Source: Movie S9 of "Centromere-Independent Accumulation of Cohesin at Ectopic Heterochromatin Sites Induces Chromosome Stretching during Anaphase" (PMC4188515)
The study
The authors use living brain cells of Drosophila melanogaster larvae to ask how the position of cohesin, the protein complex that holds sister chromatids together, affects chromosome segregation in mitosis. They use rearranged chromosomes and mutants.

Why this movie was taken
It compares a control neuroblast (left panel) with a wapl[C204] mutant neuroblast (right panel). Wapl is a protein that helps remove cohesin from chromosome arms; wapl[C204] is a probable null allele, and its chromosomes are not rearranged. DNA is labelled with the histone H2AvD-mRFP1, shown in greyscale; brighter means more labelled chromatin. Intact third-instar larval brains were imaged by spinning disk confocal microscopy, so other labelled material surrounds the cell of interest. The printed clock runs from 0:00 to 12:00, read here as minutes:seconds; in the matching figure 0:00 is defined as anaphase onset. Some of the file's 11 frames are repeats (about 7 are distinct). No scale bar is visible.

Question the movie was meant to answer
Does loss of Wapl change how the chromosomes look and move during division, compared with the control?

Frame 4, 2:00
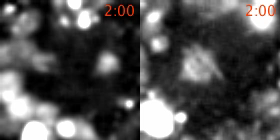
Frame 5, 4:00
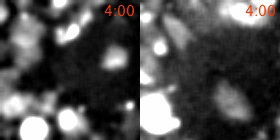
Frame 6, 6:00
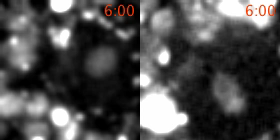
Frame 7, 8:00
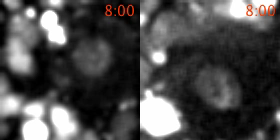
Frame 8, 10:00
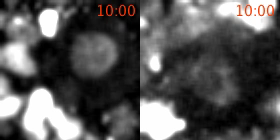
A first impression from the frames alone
Mutant sisters stay elongated along the spindle axis even when matched to the control by stage rather than by clock. Seen: at 4:00 the mutant sisters are about as far apart, in plate lengths, as the control's at 2:00, so these frames are roughly stage-matched. At that match the larger cell's mutant group is about three quarters of a plate length long along the division axis and tapers toward the midzone. The control's compact sister is about half a plate length. Two minutes later the mutant group is still about as long, while the control's has stayed compact. Known: Wapl removes arm cohesin, and late-resolving arms trail and stretch. Inference: a later anaphase start explains late separation but not shape persisting after separation, so arms may recoil or compact more slowly without Wapl. Against this, the sampling is coarse, wild-type sisters taper briefly, the control's other sister has trailing prongs at 2:00, and this is one cell per genotype.

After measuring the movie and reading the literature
Wapl-mutant chromosome sets stretched, one stays long
In the one wapl-mutant fly brain stem cell shown, both separated chromosome sets are stretched along the division axis, but two minutes later only one of the two is still long; the stretching itself is what the source paper pictures and measures.

The part that fails first: the claim that mutant sisters 'stay' elongated holds for 1 of 2 sisters in 1 cell. No second wapl cell is available, since Movie S3 is the same cell, so repetition cannot be tested.

When a fly neuroblast divides, chromatids are pulled to the poles centromere first and the arms trail. Wapl normally strips cohesin from arms beforehand. At 4:00 both mutant masses are elongated along the spindle: 0.75 of a plate long by 0.43 wide in the larger cell and 0.59 in the smaller. The control's measurable sister is 0.42 by 0.43 at 2:00, at about the same separation in plate lengths, and 0.50 at 4:00. Its other sister may be 0.49-0.59, but merges with neighbours, so the clear stage-matched difference is in the larger mutant sister. Two other wild-type cells (S1, S5) are compact at comparable or larger separations, and a C(2)EN cell with visibly trailing arms (S6) shows long masses by the same measure.

By 6:00 the larger sister is unchanged (43.7 to 43.9 px), but the smaller shortens by about 45% (54.7 to 30.4 px in S3 scale) and looks round in Fig 7A. Arms in this cell can therefore shorten quickly, unless tilt misleads, which weighs against slow recoil as a general effect of losing Wapl. Constant length in the larger sister may also hide recoil under nuclear growth.

Timing needs care. The same cell in Fig 3A is labelled 2 minutes earlier than in Fig 7A, so the apparent late separation is partly a choice of time zero. Neither clock removes the larger sister's elongation, because the comparison here is by separation. The reader's point that timing alone is not enough is supported for that sister; the recoil inference is not shown.

The source paper holds the main result: Fig 7 shows this cell and plots a 26% longer pole-to-telomere length, Fig 4 shows slower cohesin loss, and the Discussion notes stretching in late anaphase and suggests unresolved DNA links. Yeast arms also stretch through residual cohesion and then recoil. What remains is a separation-matched measurement and unequal sisters in one cell. The stretching seen is ordinary for this mutant; its cause is inferred, not tested by the movie.

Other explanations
1. Slower recoil or compaction without Wapl, as a separate defect: about 7%. For: larger sister 43.7 to 43.9 px, 1 of 2. Against: smaller sister shortens about 45% in 2 min, 1 of 2. The paper allows for chromosome structure and rigidity effects.
2. Larger sister merely frozen by nuclear reassembly, or with shortening hidden by nuclear growth: compatible with the main explanation; control masses grow over the same period. Inference.
3. Clock offset only: under 5% for the larger sister, since matching by separation or furrow leaves the difference; but the clock is uncertain by about 2 min, so it does explain at least part of the apparent delay.
4. View, tilt, focus and choice of example: about 15% for most of the effect. The control's left sister is unreliable and may be 0.49-0.59 plate; the mutant mass, about 5.4 um by the Fig 7A bar if the crop is the same, is near the top of the plotted wapl range. The smaller sister's shortening could also be tilt.
5. Background: the listed wapl stock with labelled histone carries Rad21(3TEV)-EGFP, and only wapl males were used. Not excluded.

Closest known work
PMC4188515 (opened), nearest: same cell, essentially the same length measure, same conclusion. Left over: the separation-matched comparison and the unequal sisters at 6:00, in one cell.
PMC2938479 (opened, passages): budding yeast arms stretch through residual cohesion, then recoil with condensin. Same stretch-then-recoil idea; differs in organism and locus markers, and has no Wapl loss in the passages read.
PMC9586560 (abstract only): yeast, cohesin removal in anaphase and chromatid structure. PMC5831647 (abstract opening only): Drosophila Brca2, Pds5 and Wapl; metaphase cohesion, not anaphase shape in what was shown.

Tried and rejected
Stage offset as the whole explanation: rejected for the larger sister. S3 as an independent repeat: rejected, same cell; reused to measure the smaller sister, which went against persistence. S4 wild type: no measurable pair. Control left sister: masks failed, a cropped box touched its edges at every threshold, and the short profile is unreliable. S1 frame 28 and S5 frames from about 9 are affected by neighbours or nuclear growth; the S1 and S6 plate lengths used in a check were nominal. Eight searches found no other report of wapl mass shape after separation; title and abstract searches are weak evidence of absence.

